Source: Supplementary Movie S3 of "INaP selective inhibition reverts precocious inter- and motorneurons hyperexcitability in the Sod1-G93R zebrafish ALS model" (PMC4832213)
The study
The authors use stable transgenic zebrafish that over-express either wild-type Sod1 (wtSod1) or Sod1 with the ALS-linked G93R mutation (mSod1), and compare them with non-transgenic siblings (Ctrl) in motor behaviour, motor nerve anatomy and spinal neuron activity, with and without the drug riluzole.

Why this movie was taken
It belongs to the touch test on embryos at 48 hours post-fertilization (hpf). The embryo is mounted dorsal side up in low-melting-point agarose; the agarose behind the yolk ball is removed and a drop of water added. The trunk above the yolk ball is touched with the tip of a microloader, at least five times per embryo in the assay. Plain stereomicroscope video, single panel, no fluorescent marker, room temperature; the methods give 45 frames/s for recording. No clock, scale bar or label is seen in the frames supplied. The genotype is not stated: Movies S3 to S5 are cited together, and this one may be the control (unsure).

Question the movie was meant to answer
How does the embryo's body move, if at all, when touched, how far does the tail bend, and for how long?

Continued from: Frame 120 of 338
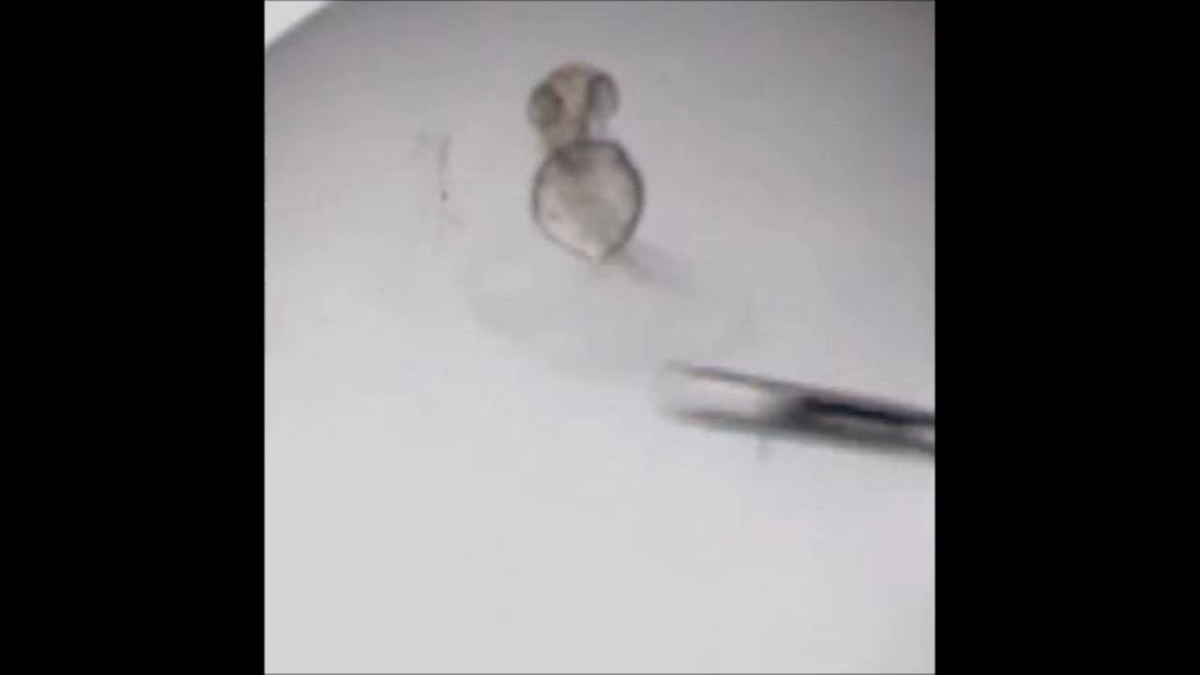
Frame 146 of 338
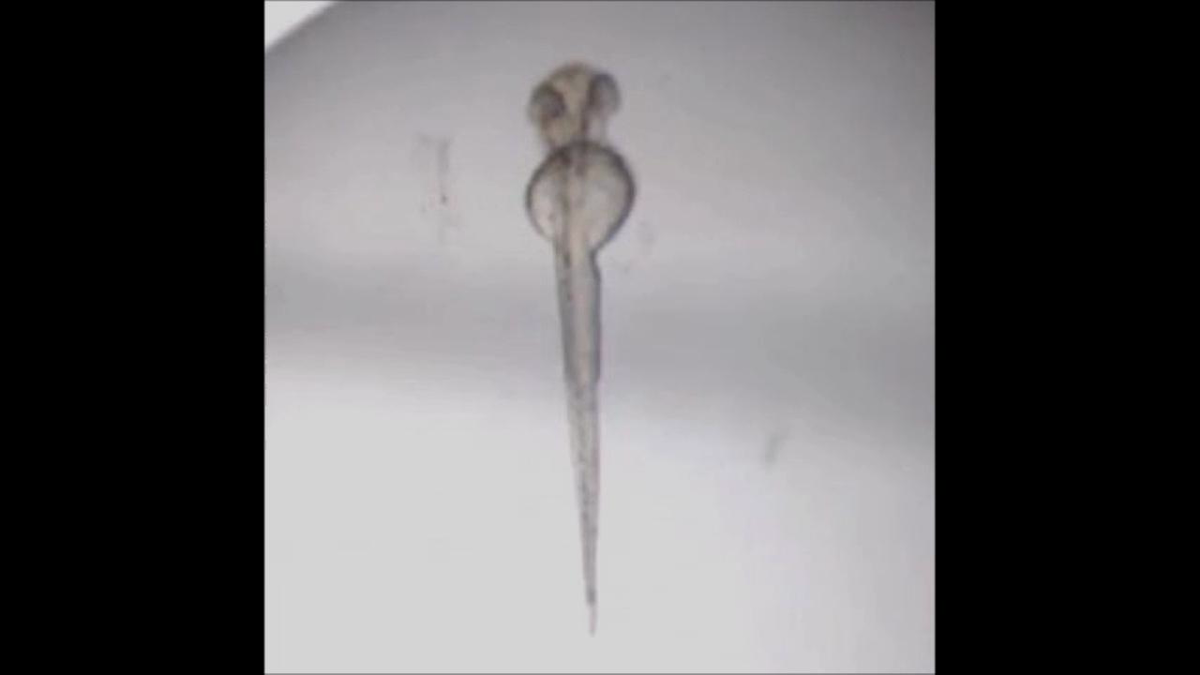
The embryo makes at least two more strokes after the probe has let go, then ends its second swimming burst and returns to rest. One frame after the last note the trunk root has swung to the far side with the tail fanned beyond it, and two frames later the trunk is curled toward the probe side with only the tail blurred. No contact drives these reversals, so the spinal rhythm is sustaining itself.

After one more frame the body forms one smooth, wide bend toward the probe side, with only the tip blurred. That bend then opens one way, reaching straight within about 14 frames, roughly 0.3 s at the stated rate. The slowing return, with no visible counter-swing, again suggests that motor neurons have fallen quiet while elastic recoil works against water drag, though fading muscle tone could contribute. The last part closes a little faster as the probe's shadow sweeps over, so disturbed water may help.

The first escape ended leaning away from the probe and this one toward it, so neither lean is likely to be a fixed body bias. The trunk is again visible above the yolk, so the body's roll reversed as swimming stopped. Vigorous movement lasted roughly 0.25 s, close to the first response, giving no clear sign of fatigue in this pair of touches.

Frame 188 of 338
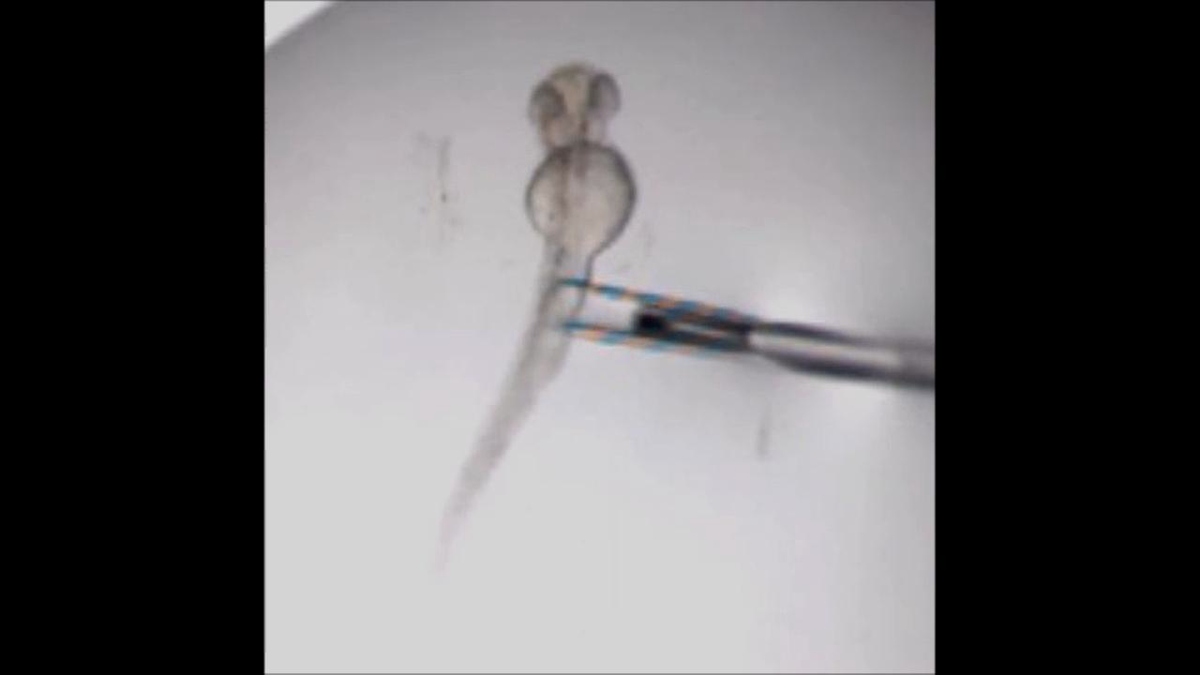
The embryo stays at rest through most of this interval and then answers the third touch with a fast, strong turn away from the probe, already partly undone by now. For about 35 frames, some 0.8 s at the stated rate, its body stays essentially straight while the probe returns and comes up against the flank behind the yolk ball. The spinal circuit fires no spontaneous bursts, and neither stirred water nor any light brushing of the flank brings it to threshold.

The probe then jabs inward. Three frames before now the trunk is displaced while the tail tip lags on the probe side, as water drag would make a passive tail do. One frame later the tail is a blurred arc on the far side whose tip has swept up to the level of the yolk. A lagging tail cannot overtake the trunk like this, so far-side motor neurons are probably contracting muscle along many segments. By now the tail has swung back down to a nearly straight, still blurred lean.

The bend follows the jab within one or two frames, much sooner than during the slow second push, so touch neurons or their targets may respond to how fast the skin is indented. This is again a first turn to the untouched side.

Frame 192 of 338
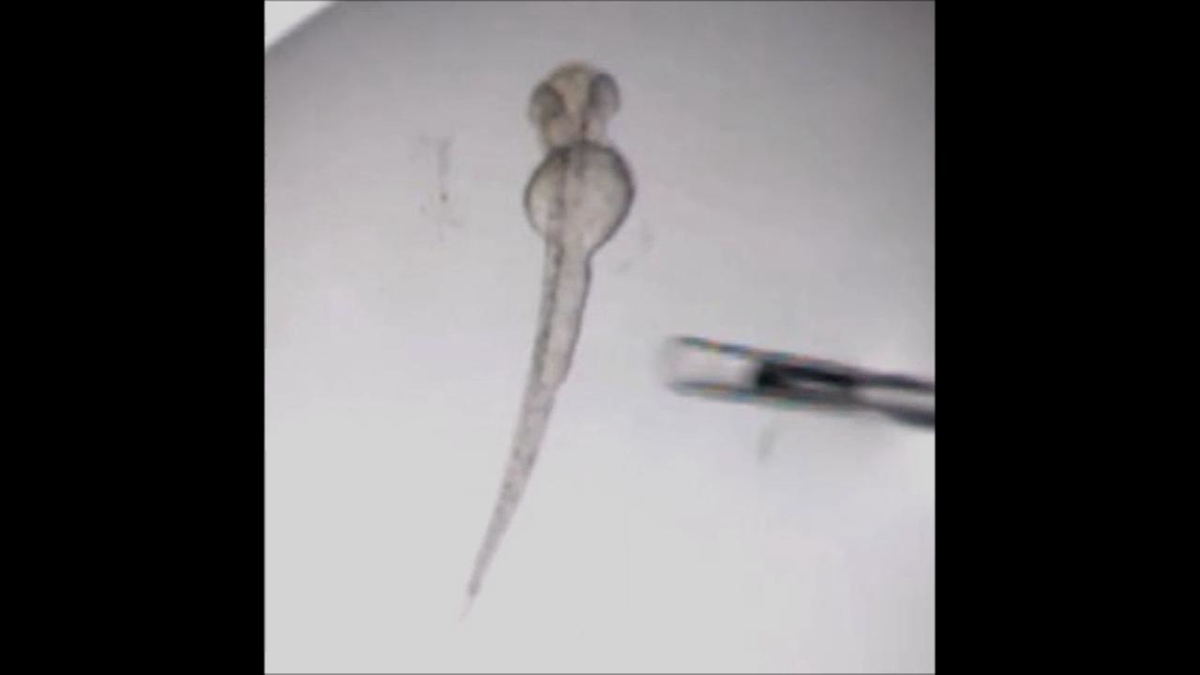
The embryo appears to have ended its answer to the third touch after a single strong turn, with no sustained swimming seen. Within one frame of the last note the tail shifts slightly further out and becomes sharp. That small outward shift after the fast return from the turn leaves room for one brief, unseen beat, but elastic settling against the probe could also produce it. No fold toward the probe, reversal or beating blur follows.

As the probe withdraws, the trunk follows it back toward the resting line, leaving a shallow, smooth lean to the far side. The trunk root straightens ahead of the tail tip, as expected if elastic recoil works against water drag with the motor neurons mostly quiet.

The initial turn and the alternating swimming can therefore apparently be separated. The jab was brief, probably about 0.1–0.15 s at the stated rate, so Rohon-Beard input may have been enough for the first contraction but too short to start a lasting rhythm. Habituation from the earlier touches could also shorten the response.

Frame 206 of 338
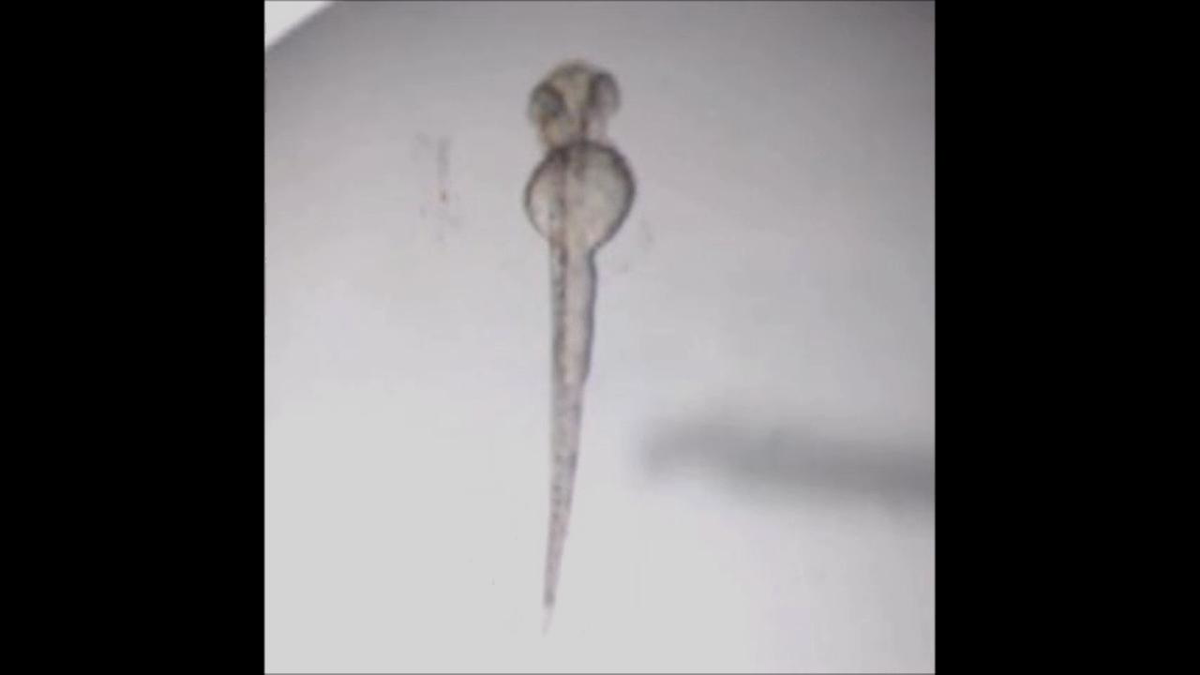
The embryo lets its tail drift back toward rest and does not swim, so the third touch has evoked one strong turn rather than a visible burst of beats. Over about 14 frames, some 0.3 s at the stated rate, the lean away from the probe shrinks quickly at first and then more slowly, with no fold, beat or swing to the other side. Returns after full swimming bursts were similarly slow. The same course after a single turn supports elastic recoil of the notochord and trunk against water drag, with motor neurons mostly quiet.

Midway, the return stalls for about four frames and the tail briefly blurs and curves slightly, just as the probe appears to leave the water. A similar sway followed the first escape, so stirred water is the likelier cause, though a weak far-side contraction remains possible.

The spinal rhythm was probably not recruited for long, but one short response cannot separate a brief stimulus from mild habituation.

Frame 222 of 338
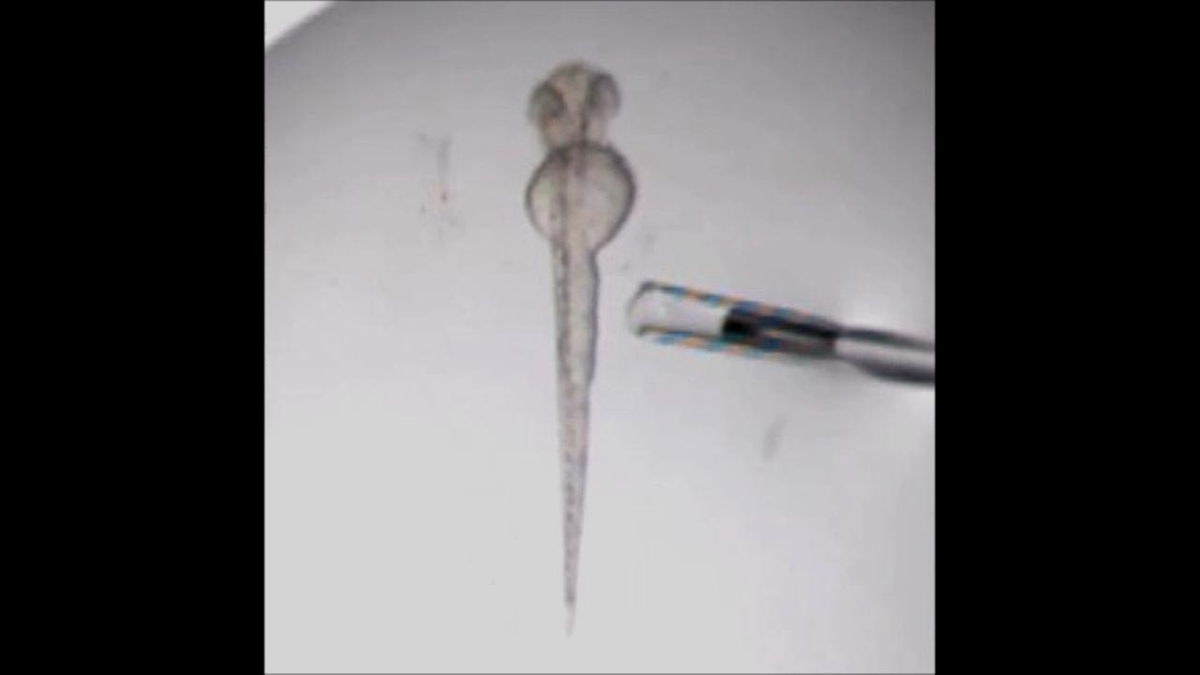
The embryo stays quiet as a fourth touch approaches, apart from one quick tail sway that is probably driven by water rather than by its motor circuit. As the probe re-enters focus and pulls back, the tail, still leaning away from it, swings about two frames (some 45 ms at the stated rate) to just past the resting line on the probe side, slightly blurred. It drifts back within three frames and then stays nearly straight. Passive recoil had been far slower, so an extra force acted. The direction matches water dragged along by the retreating probe, and no fold or repeated beating follows, although a weak contraction on the probe side is possible.

The probe then nears the flank behind the yolk ball, leaving a small gap, and the trunk does not move. Flow therefore seems able to displace the tail without driving the escape circuit to threshold. In other work, hair-cell-driven escapes mature later than touch responses, so skin contact is probably still needed here.

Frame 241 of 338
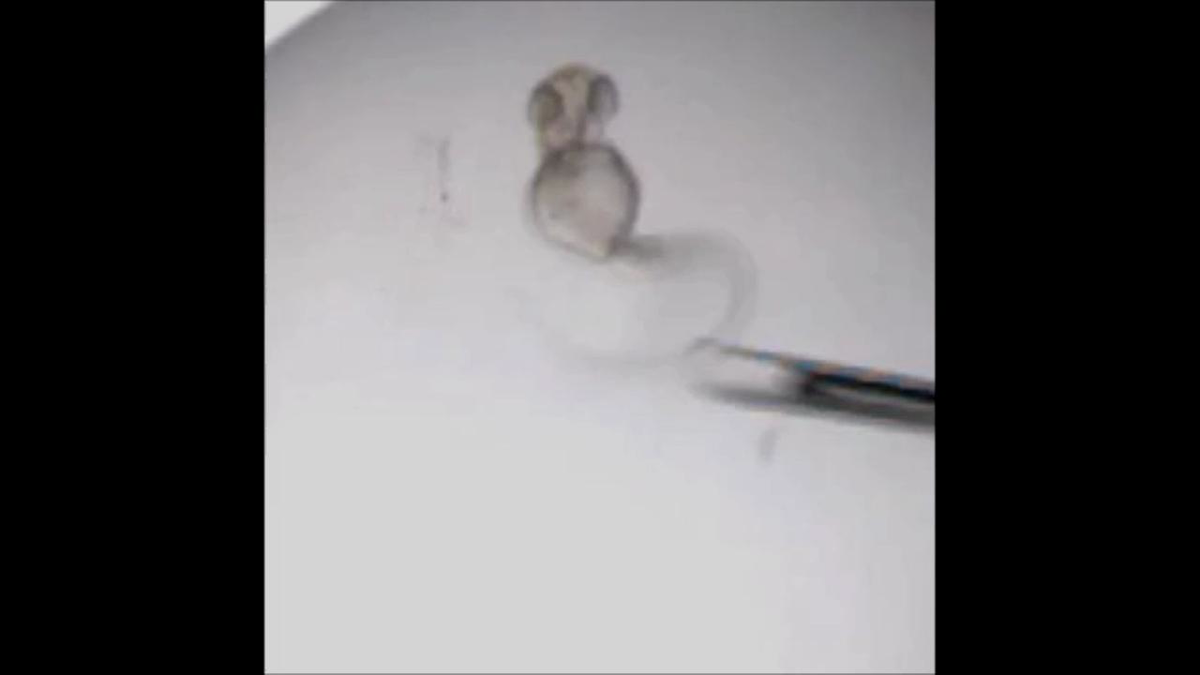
The embryo answers the fourth touch with a vigorous escape that again begins with a turn away from the probe. Contact begins within about three frames; the pressed trunk then pivots aside with its tail sharp and straight, a passive push. About eleven frames after the probe reaches the flank, the tail curls to the far side and its blurred tip leads back toward the head. Water drag would make a passive tip trail, so far-side muscle is probably contracting in the expected initial turn, although an earlier beat could be missed.

The trunk root is then kinked beside the probe and the tail smeared; after a fan back to the far side, the trunk loops toward the withdrawing probe, as expected of left-right alternation. The yolk also swings and probably rolls toward that side.

Visible bending follows contact by about 0.2 s at the stated rate: longer than the delay after the quick jab of the third touch and shorter than during the slow second push. The delay thus seems to follow how briskly the probe presses, which fits Rohon-Beard input reaching threshold sooner when the skin is indented faster. The full swimming burst argues against lasting habituation or fatigue.

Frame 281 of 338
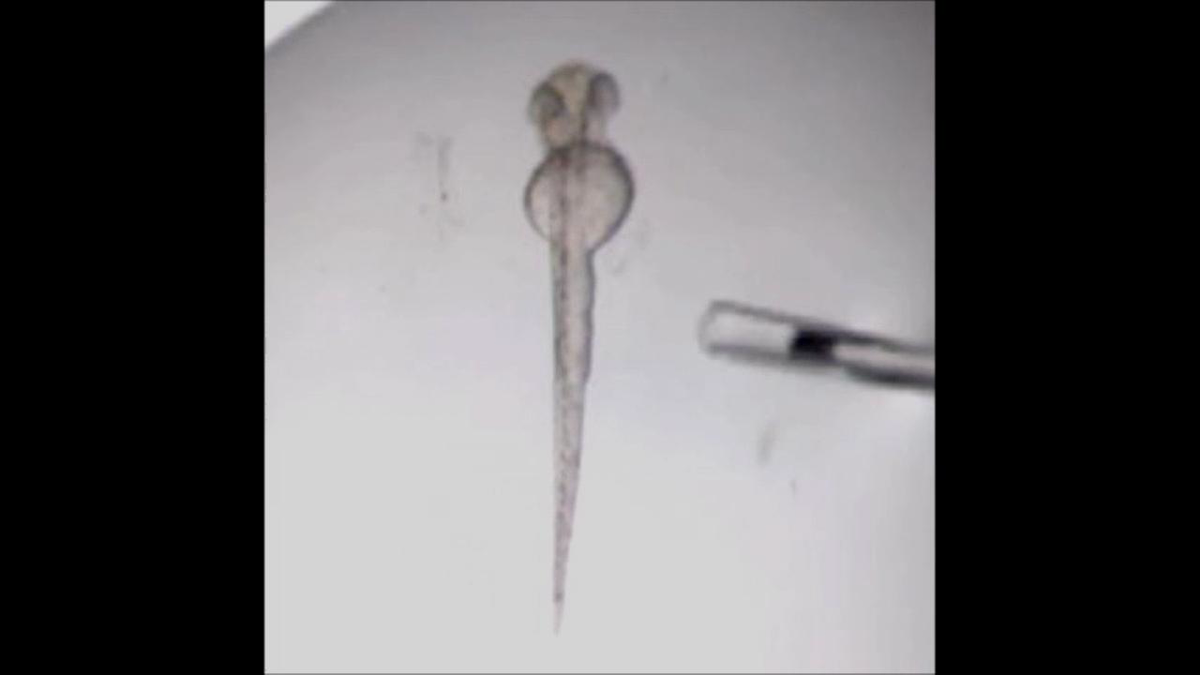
The embryo has ended its fourth-touch escape and settled back to rest before a fifth touch. One frame after its trunk was looping toward the probe, the trunk already curves to the far side with the tail fanned ahead of it, so far-side muscle has probably driven at least one more reversal. Two frames later the body forms one wide bend to that side with only the tip blurred, and no further beat is seen. Vigorous bending therefore lasted about 0.2–0.25 s at the stated rate, much like the first two escapes, so repeated touches have not clearly fatigued the motor circuit or muscle.

The lean then shrinks one way, by about half in six frames once the whole tail is sharp, and ever more slowly over the next 20 or so, with no visible counter-swing. This again fits elastic recoil against water drag with motor neurons mostly quiet, though fading muscle tone may contribute. The trunk again lies centrally over the yolk, so the front of the body has rolled back upright as trunk forces ceased.

The probe returns but remains clear of the flank, and the embryo stays still, again showing no escape without contact.

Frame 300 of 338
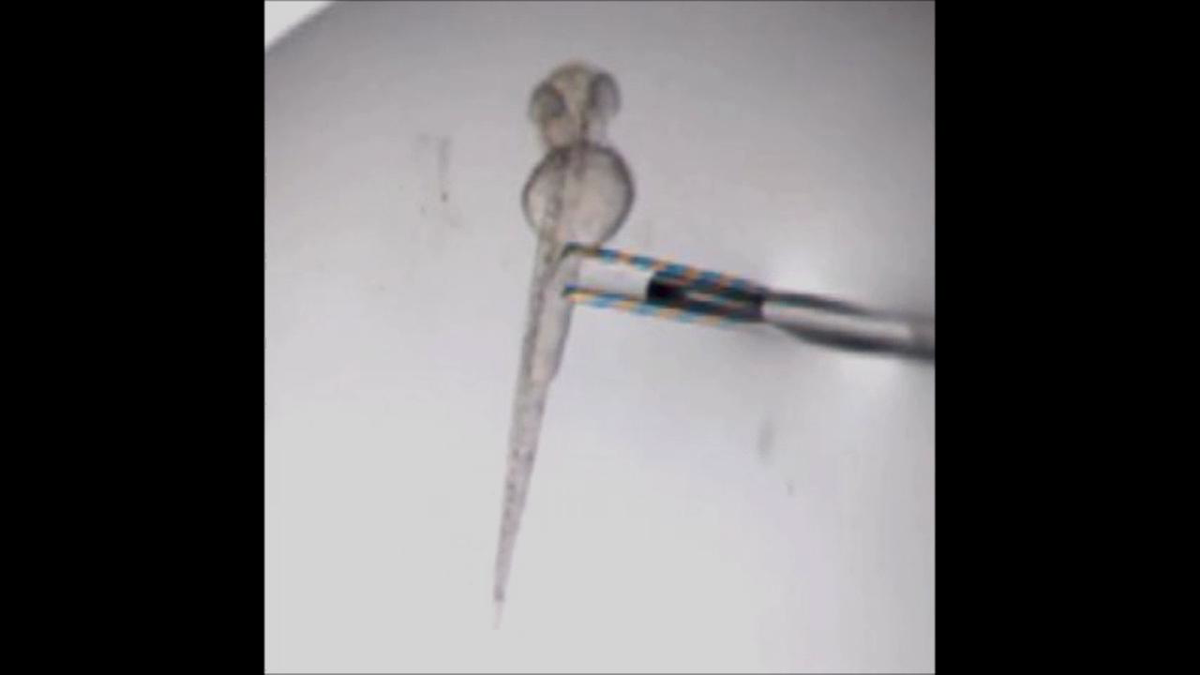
The embryo is being pushed by a fifth touch and has not yet visibly turned it into an escape. Its body stays still while the probe approaches, and hardly moves as the tip meets the flank just behind the yolk ball, about six to nine frames before now. Only within the last six frames, as the probe presses inward, does the trunk hinge at the yolk and the tail swing steadily away. The tail stays sharp and straight, and its tip neither leads nor curls as it did early in the fourth escape, so a passive push explains the movement without muscle contraction.

Contact has lasted roughly 0.13–0.2 s at the stated rate, close to the delay before visible bending on the fourth touch. Rohon-Beard input is therefore probably still summing toward the threshold of reticulospinal or spinal neurons. Silence so far is not evidence of habituation; weak contraction also cannot be excluded.

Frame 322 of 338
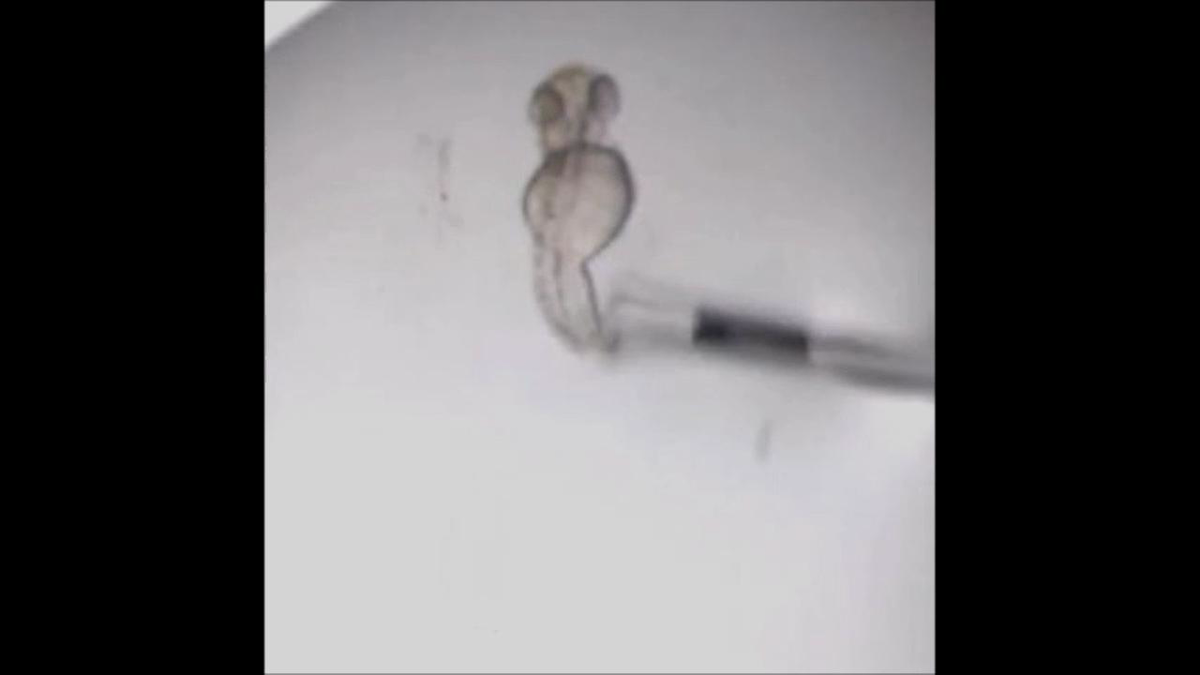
The embryo turns the fifth touch into a vigorous escape, so the earlier silence reflected a circuit not yet at threshold. For about twelve more frames the probe only levers the tail further away, sharp and straight. Within the next two frames the tail becomes a smear that spreads from the pushed line well out to the far side, so the first visible movement is again a turn away, probably driven by far-side muscle. One frame later the trunk folds and the tail sweeps under the probe as a blurred loop, against the push, so touched-side muscle is probably contracting.

The tail then fans to the far side, and by now the trunk curls toward the withdrawing probe while the rest of the tail is blurred out of sight. At least four bends in about eight frames, some 0.18 s at the stated rate, fit alternating motor drive.

Visible bending came roughly 0.5 s after contact, the longest delay so far and under the gentlest pressing. Slow indentation probably made Rohon-Beard input build more slowly, though mild habituation is possible. The strong bends give no clear sign of motor fatigue.

